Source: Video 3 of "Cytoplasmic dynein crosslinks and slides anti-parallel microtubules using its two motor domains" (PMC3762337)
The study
The authors use purified proteins, and separately human cells, to ask how the motor cytoplasmic dynein acts on microtubules and which parts of the motor matter.

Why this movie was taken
It is an in vitro assay on single pairs of microtubules, made to be easier to read than large bundles. There are no cells. Green: biotinylated 'track' microtubules fixed to a streptavidin-coated coverslip. Red: 'transport' microtubules, added after dynein (about 100 nM) had bound to the tracks without ATP and the excess was washed out. Dynein itself is not shown in a colour. The chamber then received buffer with 2 mM ATP and was imaged by TIRF. Microtubules were assembled from pig brain tubulin. One panel; total time 271 s over 55 frames, so about 5 s per frame if evenly spaced. No scale given.

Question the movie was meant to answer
With ATP present, does the red microtubule change position relative to the green one, and if so, how does its position vary over time?

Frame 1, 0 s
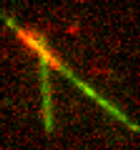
This is a minimal, cell-free sliding system: a track microtubule fixed to the glass by biotin and streptavidin, a transport microtubule held only through its contacts with the track, and unlabelled brain dynein presumably bridging the two. Cytoplasmic dynein is a dimer with two AAA+ motor domains, each gripping tubulin through a small domain at the tip of a stalk. From other work, ATP binding loosens that grip, and the hydrolysis cycle drives steps toward the microtubule minus end. Dynein normally carries cargo by its tail; to move one microtubule along another, it must hold both, either with one motor domain on each or through another part of the molecule. The experiment asks whether such links produce directed sliding, back-and-forth movement, or merely tethering.

At this first time point, the short transport microtubule lies aligned along one portion of the long track, its whole length apparently overlapping it, as expected if several dyneins zip the pair together. Bare track extends beyond both ends, leaving room to slide either way. A second track meets the first within the overlap and could offer competing binding sites. Neither microtubule's polarity is marked, so parallel and antiparallel pairing cannot be distinguished, and one frame cannot show whether the motors are already moving it.

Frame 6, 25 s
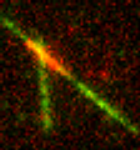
The dynein links now let the transport microtubule slide along its track. Both of its ends shift the same way, toward the longer stretch of free track, by roughly a fifth of its length in 25 s, so this is translocation rather than growth or shortening. The two tracks keep their places relative to each other, and the whole field drifts only slightly and mostly sideways to the long track, so stage drift is not the cause. Nothing moves for the first 5 s; most of the advance then comes between 5 and 20 s, without an obvious reversal, and the microtubule stays aligned with the long track as it passes the junction.

Probably some dyneins step while others hold the pair together, with ATP turnover continually releasing and remaking the links. Thermal diffusion on weakly held tethers could also give a short run like this, as could residual flow; a longer run or a reversal would help separate them. The leading tip is fainter than the rest, perhaps because it carries less label or is less firmly zippered to the track. The direction does not reveal polarity, because how dynein grips each microtubule is unknown.

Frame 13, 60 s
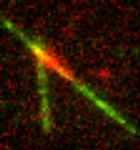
The dynein links keep moving the transport microtubule the same way, so the earlier run continues. Both ends advance by roughly a fifth of its length in 35 s, exposing track behind the trailing end. Progress comes in small increments without a clear reversal, at a somewhat slower average pace than in the first interval. The advance over 60 s, about two-fifths of its length, favours directed stepping over free diffusion, though slow residual flow is not excluded.

The movement is slow. If this microtubule is 2 to 3 micrometres long, a guess without a scale, the speed is probably 10 to 30 nanometres per second, well below the several hundred typical of dynein gliding in other work. Probably many dyneins share the overlap, with some pulling while others bind passively or pull the opposite way and add drag. In other work, mammalian dynein alone does not walk processively as a single molecule yet drives microtubule gliding (PMC7649786), which also fits a team effort here. The second track has not captured the microtubule at the junction, which suggests that the links to the long track dominate.

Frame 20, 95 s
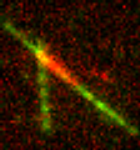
The dynein links nearly stop moving the transport microtubule, then start again in the same direction. From 60 to about 90 s it gains only about a twentieth of its length, with the trailing end almost stationary; it picks up again by 95 s, for about a tenth of its length in all. The trailing end now lies at about the junction with the second track. The length is essentially unchanged, and the two tracks keep their places relative to each other.

Because the transport microtubule still overlaps the long track fully, the near-pause cannot be blamed on lost overlap. More likely the balance within the group of motors fluctuates: several dyneins stay strongly bound and act as brakes until ATP-driven release lets the stepping ones win. Such a pause and restart fits this better than steady residual flow. Dyneins on the second track might also add drag, since the trailing end stalls as it reaches the junction; faster sliding once that end clears the junction would support this. No clear reversal has occurred.

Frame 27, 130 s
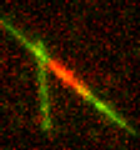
The dyneins slide the transport microtubule much faster than in the previous interval, in the same direction and with no clear reversal. Both ends advance by about three-tenths of its length in 35 s, roughly three times the preceding gain and close to the initial rate. Most of this comes in a burst that lasts until about 110 s; the rest of the interval is slower. The total run is now roughly four-fifths of a length, so directed stepping looks increasingly likely over diffusion along a passive tether.

The trailing end clears the junction by about 110 to 120 s, so dyneins there probably no longer contact the transport microtubule. However, the burst began while that end was still at the junction and faded around the time of clearance, so the idea that the second track was the main brake gains little support. Changing numbers of pulling and resisting dyneins within the overlap probably explain the uneven pace better. The microtubule stays aligned with the track, so enough links persist to hold the pair together as individual motors release and rebind.

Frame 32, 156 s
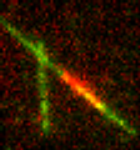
The dyneins now drive the transport microtubule at its fastest sustained pace so far: both ends advance by more than a third of its length in 26 s, nearly twice the previous interval's average rate. It creeps until about 141 s, then gains about a third of its length in 15 s without reversal. Its length is nearly constant, so this is still sliding. The total run is about 1.2 lengths, which makes diffusion on passive tethers an unlikely explanation.

Overlap with the long track remains complete, so the speed-up probably reflects fewer resisting links or better-coordinated stepping rather than a longer overlap. Release from the second track is a poor explanation: the trailing end had cleared the junction some 20 to 30 s before the burst, and a dynein spans only tens of nanometres, too little to bridge a gap that the microscope resolves. Ahead, about four-fifths of a length of track remains before the microtubule would begin to lose overlap.

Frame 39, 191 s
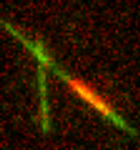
The dyneins keep sliding the transport microtubule toward the same end of the track, but the fast phase is over: both ends advance by roughly a fifth of its length in 35 s, less than half the preceding average rate. It creeps forward fairly evenly until about 186 s and then shows no further gain by 191 s. There is no clear reversal, so the motor ensemble seems to change speed without changing direction.

Overlap is still complete, with about two-thirds of a length of free track ahead, so lost binding sites cannot explain the slowing. The trailing end is now more than half a length past the junction, so drag from the second track cannot explain it either. Probably the balance between pulling and resisting dyneins shifts as links release and rebind, though a local obstacle or uneven dynein density along the track could also contribute.

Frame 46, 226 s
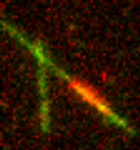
The dynein links now hold the transport microtubule almost still. Over 35 s neither end shifts along the track by more than the flicker between frames, making this the longest pause so far; it probably began around 181 to 191 s, when the advance faded. The microtubule keeps its length, stays aligned, and does not slip back.

The lack of detectable wandering suggests a firm hold rather than loose tethering, and steady residual flow becomes still harder to reconcile with the run. Probably pulling and resisting dyneins have reached a stalemate, or a few inactive motors that ATP does not release are anchoring the pair. A defect on the track or sticking to the glass could look the same. Track end is not the cause, since at least half a length of free track remains ahead. General ATP exhaustion seems unlikely at 2 mM, but only renewed sliding would rule it out.

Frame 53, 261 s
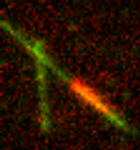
The dynein links still hold the transport microtubule in place. Neither end shifts along the track by more than the flicker between frames, with no renewed advance, no slip back and no loosening from the track. The pause has now lasted about 75 s, more than twice as long as the slow phases of roughly 30 s that interrupted the run.

That duration makes a simple stalemate between pulling and resisting motors less convincing, because continual release and rebinding might have tipped the balance by now, as it apparently did earlier. A lasting anchor seems more likely: perhaps a few dyneins locked in a strongly bound state, a defect on the track, or sticking to the glass. Light damage to the motors, or a broader loss of activity, also remains possible, since nothing else in the field reports whether dynein is still working. Over the movie, the pair shows directed, uneven sliding of about 1.4 microtubule lengths, then sustained arrest, without clear back-and-forth motion.

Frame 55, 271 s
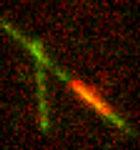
The dynein links keep the transport microtubule arrested to the end of the movie. Both ends stay within frame-to-frame flicker, and the microtubule remains fully aligned on its track with free track still ahead. The pause has now lasted about 80 s, which fits a lasting anchor somewhat better than a brief stalemate between motors. It still cannot separate strongly bound or damaged dyneins from a track defect or sticking to the glass.

For this pair, position changes in one direction at an uneven pace and then levels off, without clear oscillation. The long run makes purely passive tethering unlikely and is best explained by dynein gripping both microtubules while stepping on at least one. The movie cannot show whether the two motor domains of one dimer bridge the pair, or how the microtubules' polarities are arranged; polarity-marked microtubules and dyneins with altered tails or a single motor domain would test this.

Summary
Dynein, unlabelled here, apparently links a transport microtubule to a glass-fixed track and uses ATP to slide one along the other. From other work, each motor domain steps toward the minus end as ATP cycles it between tight and weak binding. At 0 s the transport microtubule lies fully overlapped with the track. It has moved about two-fifths of its length by 60 s, nearly stops until about 90 s, then advances in bursts. Its trailing end clears the junction with a second track at about 110 to 120 s. Sliding is fastest from about 141 to 156 s, when the total run reaches about 1.2 lengths. It then creeps until about 186 s and stays arrested to 271 s, at about 1.4 lengths, with free track still ahead. Constant length and movement relative to both tracks show sliding rather than growth or drift. Probably several dyneins share the overlap, some pulling and others resisting, so the pace varies while the pair stays aligned. In other work, mammalian dynein alone is not processive as a single molecule but does drive microtubule gliding (PMC7649786), which fits a team effort.

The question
Yes: the transport microtubule changes position relative to its track. Position advances in one direction at an uneven pace, shown by 0, 60 and 156 s, then levels off, shown by the nearly identical positions at 226 and 271 s. I saw no clear reversal or oscillation, though small ones could hide below the resolution.

For this one pair the answer is clear. It is only partial for mechanism: dynein-driven stepping is the best explanation, but there is no ATP-free or dynein-free control here, polarity is unmarked, and how dynein bridges the pair cannot be seen. One pair also cannot show how typical this is.

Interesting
1. Sliding stops for about 85 s with full overlap and about two-thirds of a length of free track ahead. A locked dynein, track defect, glass sticking or light damage could anchor the pair. The arrest is clear; its cause is not. Vary light exposure, exchange fresh ATP buffer, and image labelled dynein.

2. Speed changes several-fold without clear reversal, from a near-pause at 60 to 90 s to about a third of a length in 15 s at 141 to 156 s. Numbers of pulling and resisting dyneins may fluctuate while one direction dominates, perhaps set by the pair's polarity. I am fairly sure of the uneven pace, less of its cause. Track many pairs with marked polarity across dynein densities and overlap lengths.

3. The transport microtubule passes the junction without switching tracks or bending visibly, although it nearly stops as its trailing end arrives there. Multiple links to the long track may outcompete those to the second, whose dynein occupancy is unknown. The passage is clear; the competition is a guess, and the fastest burst came only after the junction was well cleared. Test shorter transport microtubules, varied crossing angles and labelled dynein.

